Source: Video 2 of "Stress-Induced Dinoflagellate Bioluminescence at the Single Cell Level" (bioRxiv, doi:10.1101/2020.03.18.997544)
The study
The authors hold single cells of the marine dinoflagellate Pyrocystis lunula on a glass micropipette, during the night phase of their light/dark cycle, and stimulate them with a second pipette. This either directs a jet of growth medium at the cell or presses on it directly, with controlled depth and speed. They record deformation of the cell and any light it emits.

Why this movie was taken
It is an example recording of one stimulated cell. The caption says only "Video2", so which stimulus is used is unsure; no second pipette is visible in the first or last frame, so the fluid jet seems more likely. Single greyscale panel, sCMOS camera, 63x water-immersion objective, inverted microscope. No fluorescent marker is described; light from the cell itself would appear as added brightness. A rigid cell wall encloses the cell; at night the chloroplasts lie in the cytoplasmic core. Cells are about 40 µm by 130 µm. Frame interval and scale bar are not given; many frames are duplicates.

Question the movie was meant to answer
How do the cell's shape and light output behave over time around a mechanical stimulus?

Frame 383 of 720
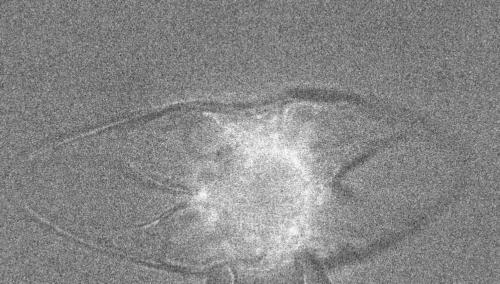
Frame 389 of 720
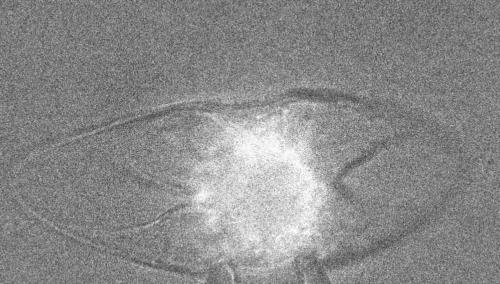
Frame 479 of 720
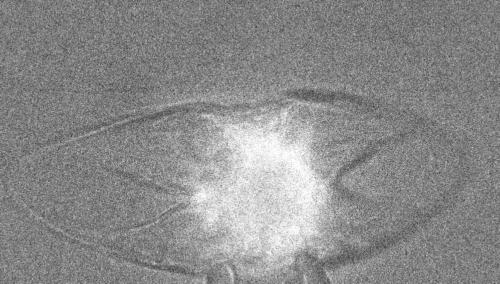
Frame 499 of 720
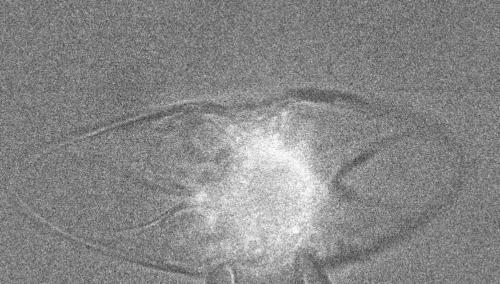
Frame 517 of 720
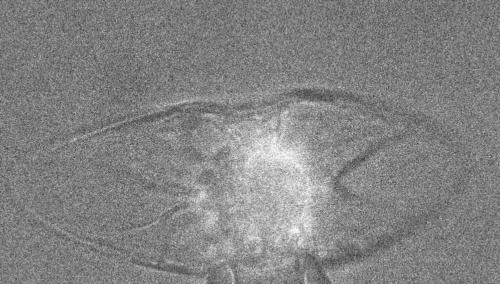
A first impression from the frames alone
Relighting coincides with small changes in wall motion in both directions. Seen: light returns as the stalled wall resumes sinking (385), as sinking turns to easing (about 441) and as recoil begins (525). It falls while the wall is nearly still (about 345-377 and 479-517). Movements are around 1% of the cell's width or less. Inference: the transducer may respond to change of strain in either direction and be very sensitive once primed. The second flash, during steady creep, does not fit neatly.

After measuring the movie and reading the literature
A dented glowing cell relights three times
One glowing alga held dented by what is probably a water jet brightens again three times close to small changes in its movement, but much of that movement is the whole cell rocking and the dent itself does not change ahead of the light at all three, so cause is not shown.

Two things come first. No jet log and no small imposed steps on a glowing cell exist here, so the proposed cause cannot be tested. And the nearest test I could run went against it: when the dent is measured relative to its flanks or the far wall, a change of rate precedes light in only 1 of 3 relights.

Pyrocystis lunula flashes when its wall is deformed. The first reader saw the glow return three times while the cell stayed dented and proposed a transducer that answers to change in either direction and is very sensitive once primed.

The relights are real: 3 of 3, in one cell, at 381-383, 437 and 523, with flat background and little saturation. Small motions are real too; a static wall under the recorded glow gives at most 0.21 px of false movement. In raw position the motion changes at 367-373, 429-435 and 511-523 in most regions, ahead of or with the light at 3 of 3.

However, the far wall shares the first break, so part of it is whole-cell rocking. Local dent rate changes at about 389 (CI 379-397), at or after the first relight; the second has no supported break; the third coincides with light at 523-525. Misses are common: before frame 220, 0 of 3-5 breaks per region are followed by light, and with the cell glowing only 2 of 4 to 2 of 6 in three regions, though 2 of 2 at the far wall. Shifted-time tests give p=0.05-0.38 for the raw relight breaks.

In Video 3, one other cell flashes on 4 of 6 inward and 6 of 6 outward pipette steps and never in 11 holds. That agrees with the paper's loading and unloading statement, but those steps are large and begin after the light has decayed. It supports the general idea of response in both directions, not raised sensitivity in a primed cell.

I put repeated firing under an unsteady jet at about 0.4 and autonomous repeat firing under a sustained dent at about 0.37; the data hardly separate them. Different parts of the core may also contribute, since the added light is distributed differently between relights.

All five figures and the supplement were checked. Fig. 2c-f probably shows this cell, but the relights are not described. What remains new is only that one jet-dented cell relit before its glow had decayed, which bears on the paper's remark that an excitable flash would ignore further input.

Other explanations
1. Autonomous repetitive firing under sustained strain, wall timing accidental: about 0.37. For: onsets spaced about 60, 83, 55, 86 frames; local dent breaks do not precede light; chance alignment plausible. Against: 0 of 11 held periods in Video 3 re-fire, though that is another cell and a solid pipette.
2. Successive recruitment of different parts of the core: about 0.12, may combine with either. For: maps of added light differ between events, left rim strongest in the third relight. Against: regional rise peaks fall within 2-4 frames except at the weak 437 event; shadowing and depletion could shape the maps.
3. Light or its calcium signal altering the wall (contraction): about 0.07. For: the dent break at the first relight (389) lies after light onset, CI including it. Against: raw position breaks lead, and far wall moves too.
4. Tracking bias from glow, focus or lamp change: under 0.05 (synthetic control, dark flanks and far wall agree, flat background).

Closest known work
Nearest, opened: source preprint 10.1101/2020.03.18.997544. Same species and set-up, probably same cell; reports response to loading and unloading and to rate. It does not describe relighting before the previous flash has decayed; that, in one cell, is all that is left as new.
PMC9263131 (opened at passages): chambers of dinoflagellates, light rises with strain and strain rate, falls over cycles, rose on compression and fell on release in one test. Populations only.
PMC13240182 (opened at passages): P. lunula in gels, thresholds of strain and rate, exhaustion. Counts of cells.
PMC11177854 (opened at passages): calls later flashes ambiguous in its mixing chamber; no wall measurement.
PMC7084563, PMC5298346 (openings only): biochemistry and proton channel.
Older single-cell flash and AFM papers were not found in the open texts, so absence from print is not established.

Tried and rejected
Glow bias: rejected by synthetic control. Velocity-light correlation: not above circular shifts. Dimming whenever the wall is still: stillness holds for 463-511, but over 345-371 the dent creeps inward at 0.018±0.006 px/frame while light falls, and light also falls in the fastest recoil. My first reading that dent rate does not change at the first relight: corrected; over 345-405 it does (0.017 to 0.063 px/frame, dBIC 12.7), but at or after light onset. Pipette-lip tracking failed, unused. Video 3 tracker saturates at -25 px and sometimes jumps, so only step times and direction were used. Real time per file frame of Video 2 could not be settled; delays are in file frames.

